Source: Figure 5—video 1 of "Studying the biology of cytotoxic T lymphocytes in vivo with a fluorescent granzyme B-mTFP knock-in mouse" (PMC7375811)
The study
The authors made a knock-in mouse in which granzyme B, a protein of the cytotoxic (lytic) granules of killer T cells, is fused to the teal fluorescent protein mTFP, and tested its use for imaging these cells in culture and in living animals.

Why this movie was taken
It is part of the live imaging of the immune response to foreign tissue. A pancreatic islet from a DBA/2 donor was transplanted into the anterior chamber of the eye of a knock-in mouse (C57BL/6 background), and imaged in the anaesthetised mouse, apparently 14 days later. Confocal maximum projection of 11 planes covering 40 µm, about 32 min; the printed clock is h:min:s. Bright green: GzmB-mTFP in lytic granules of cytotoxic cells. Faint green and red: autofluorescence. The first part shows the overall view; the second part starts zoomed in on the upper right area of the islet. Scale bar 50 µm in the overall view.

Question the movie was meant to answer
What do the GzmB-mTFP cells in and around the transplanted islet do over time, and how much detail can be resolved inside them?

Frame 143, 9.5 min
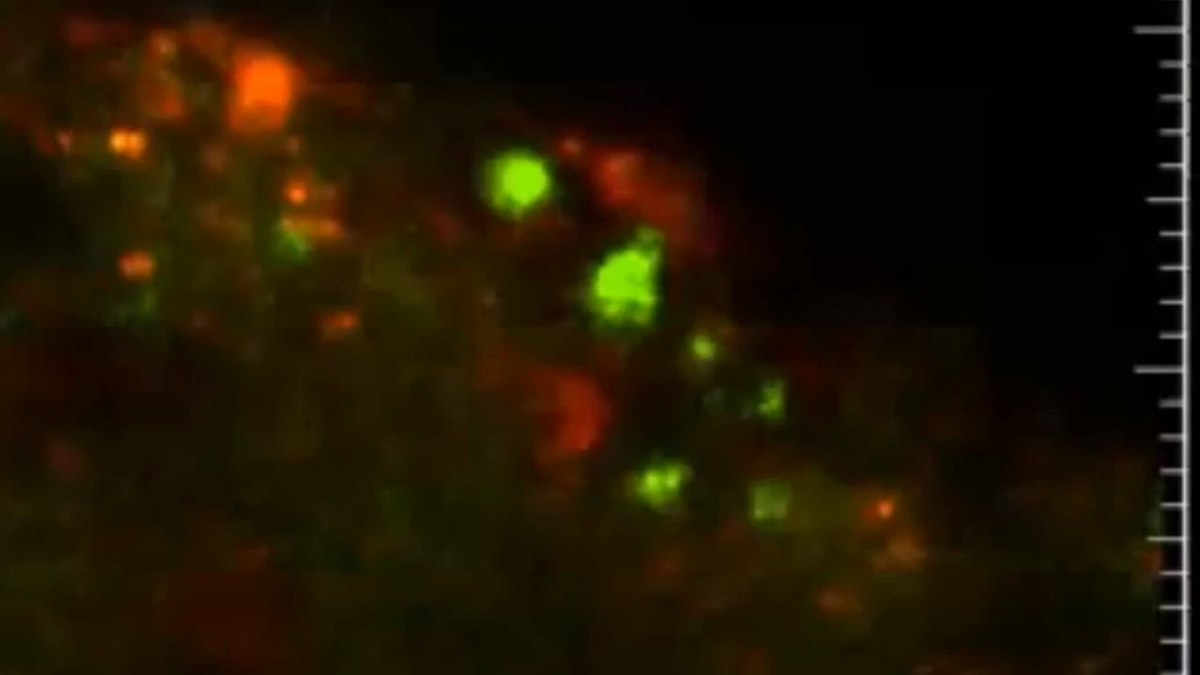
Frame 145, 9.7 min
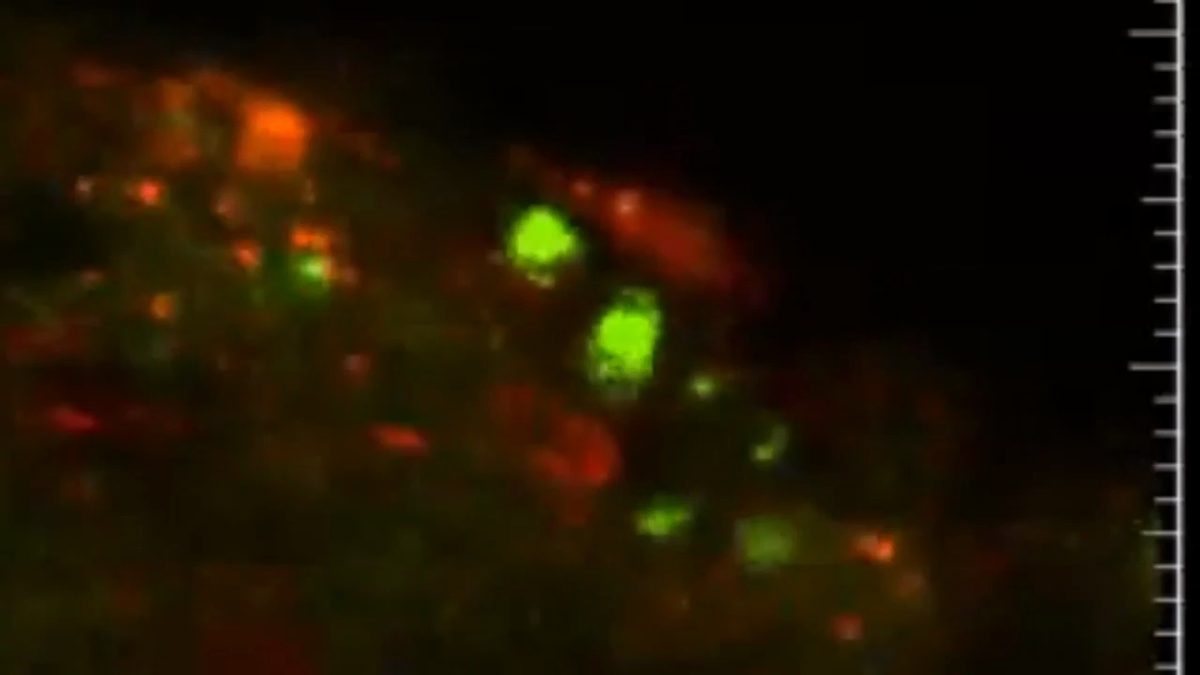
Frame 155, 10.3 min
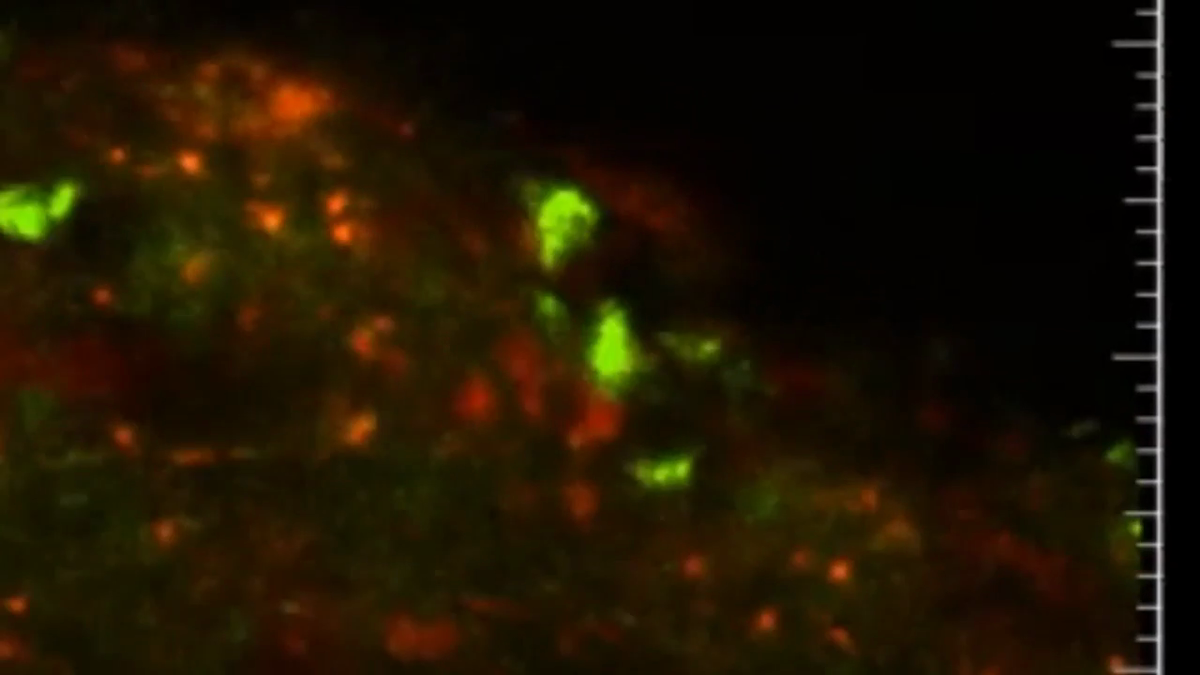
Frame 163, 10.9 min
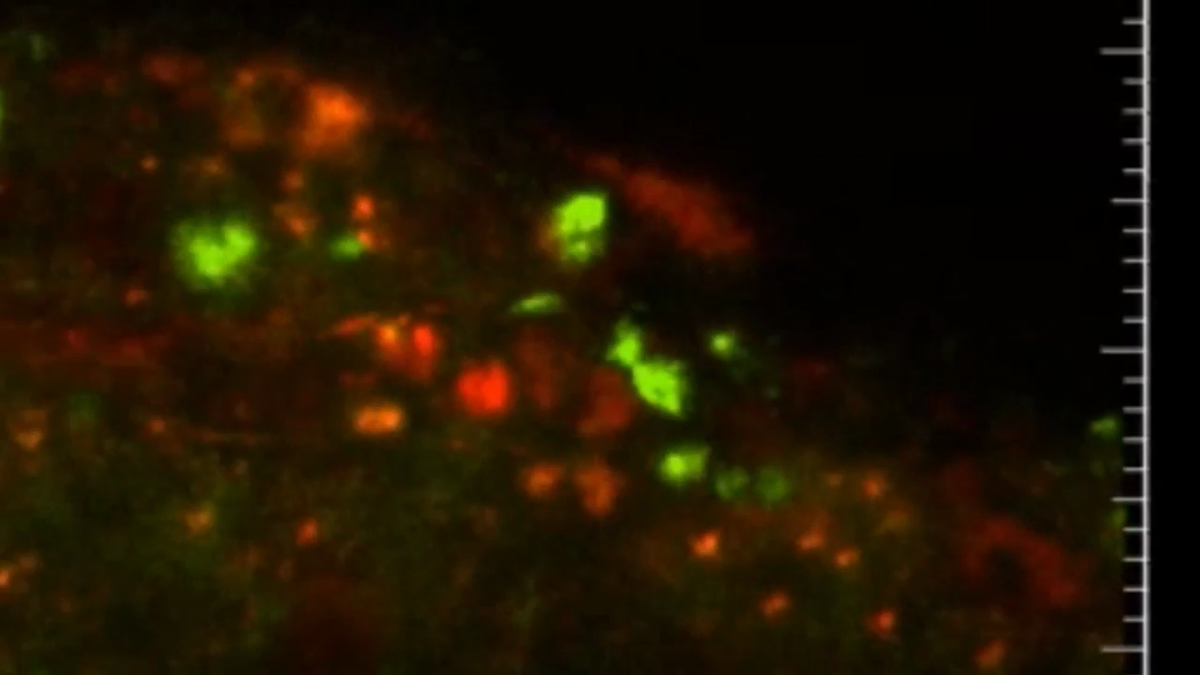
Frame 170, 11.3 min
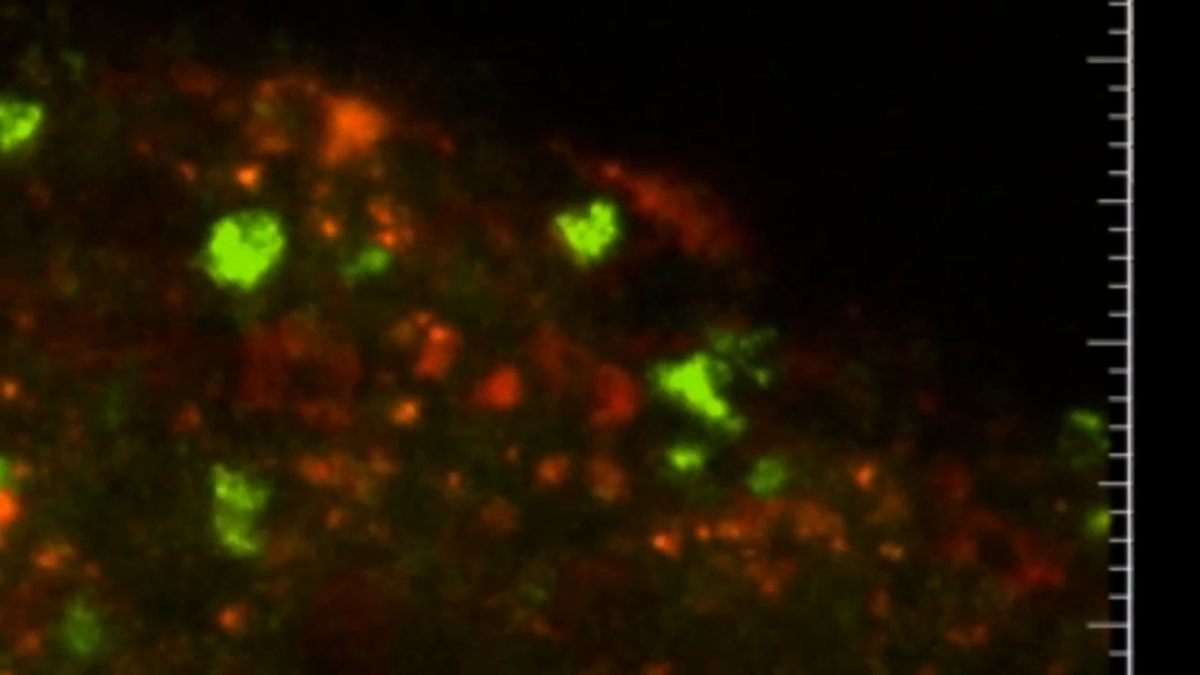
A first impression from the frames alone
One cytotoxic cell crawls persistently along the graft edge past neighbours that stay put. Seen: the cell advances in one direction along the margin, about 40 µm net over most of the recording as measured in the notes. It passes dim GzmB-mTFP patches that keep their sites and then stops next to a small labelled cell. Inference: the edge may act as a track (matrix, vessel or capsule-like surface), and stop/go may be set by each cell's own state, since neighbours only micrometres away behave differently. Known: effector T cells slow on antigen but also follow matrix and vessels in tissue.

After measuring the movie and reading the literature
One killer T cell crawls past parked neighbours
In a rejected islet graft in a living mouse eye, one of five granzyme-labelled objects followed together near the rim crawled about 42 µm in 22 minutes and then idled, while three dim neighbours stayed at their sites and a fourth, bright one shifted slowly; the movie cannot show that the rim guided it.

What cannot be tested comes first: this is a 2D projection without vessel, matrix, calcium or cell-type signal, so neither guidance by the rim nor the reason for stopping can be decided. The needed 3D tracking cannot be run either.

What is seen is one crawling cell. Of five labelled objects followed in this corner, one crawls, three dim patches hold their sites within 2-5 µm, and the bright round neighbour shifts 15 µm slowly. The cited frames are an edited zoom with a long freeze, so I used the fixed-scale overview, registered on autofluorescence. The cell advanced 42 µm net in 22 min at about 2.5 µm/min, straightness 0.78; without correction it is 44 µm, so drift is not the cause.

Edge-following holds for one leg only. The cell first moved deeper into the graft, then ran at 14-17 µm from a fixed outline for about 13 min, then turned inward. Only about 1% of rotated copies of that leg keep so constant a depth, but I chose the leg after seeing it. A census speaks against a general track: among at most 12 rim objects, three exceed 10 µm net, and only this cell has a leg within 10° of the rim direction. A corneal cell persists for some 65 µm with no graft rim visible, and rim cells in the vessel-labelled graft movie mostly stay put.

The cell did not visibly dock on the small labelled cell; centres stayed about 14 µm apart. It idled about 6 min, crept backwards and faded, perhaps leaving the slab.

Identity is reasonably secure. Around 11-15 min it overlaps a dim stationary patch. In the frozen frame, where arrows mark lytic granules in one migrating cell, the leftmost of four arrows falls on that patch, separate before and left behind afterwards. A transient attachment cannot be excluded, but the frame should not be read as one cell.

The source paper gives velocities for this recording (mean 5.5 µm/min, faster than mine) but no track shape, edge relation or stationary neighbours. The nearest known work, in an overlapping eye model, found CTLs largely stationary on grafts. In autoimmune pancreas, CD8 cells are mostly arrested in islets, while cells near large vessels follow linear tracks. A lone mover among parked cells is an ordinary example of known behaviour.

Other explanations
1. Tissue drift: about 3% (42 vs 44 µm with and without correction). 
2. Cells taking turns in focus, or an identity swap at 11-15 min: about 10%. Overlap is real, but the bright body is followed on both sides and the patch is left behind. A 3D test cannot be run on a projection.
3. Rim, matrix or vessel guidance: about 12%. FOR: one 13-min leg at nearly constant depth, matched by about 1% of rotated copies (leg chosen post hoc). AGAINST: only 1 of at most 12 rim objects; other long rim movers go across or obliquely; the cell turns inward before and after; a corneal cell persists with no graft rim; 0 of 2 other movies repeat it. The needed test, vessel and collagen signal, is absent here.
4. Intrinsic stop/go state versus local antigen contact: not separable; no calcium, target or state marker.
5. Pause as arrest on a labelled neighbour: about 10%; centres 14 µm apart. The loss after 28 min fits leaving the slab or focus change.
6. Dim patches are remnants or non-T cells rather than parked CTLs: about 30%; cannot be tested.

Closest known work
Nearest: PMC7369940 (opened). Overlapping eye model with DBA/2 islets; CD8 CTLs 'rather stationary' on the graft at POD13, median displacement 5.1 µm, versus 8.7 µm and heterogeneous in a mixed population. Same: parked cells with some movers. Left as new: only one described example, a 42 µm mover with one leg parallel to the rim.
PMC5990596 (opened): T cells confined in islets (directionality <0.2), linear tracks along large vessels in exocrine pancreas. Same idea of guidance; there vessels are labelled and the setting is autoimmune.
PMC5778106 (opened): cells in islets about 3.5 µm/min with arrest >80%, faster CD8 cells outside. Same: arrest beside motility; no edge track in the passages read.
PMC3063765, PMC6365440: search results only, not opened.

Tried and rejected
Measuring in the zoomed part: it zooms, pans and freezes. Drift as the cause: rejected. Per-image edge distance: varied with focus (7-23 µm), replaced by a fixed outline. Rim census and rotation test: added on re-check; the census went against edge guidance, the rotation test for it but post hoc. Whole-field tracking breaks tracks and split this cell. Median-step drift in video 2 unreliable (scale bar gained a false 36 µm), so read by eye. Searches for edge crawling in ACE grafts found nothing closer.

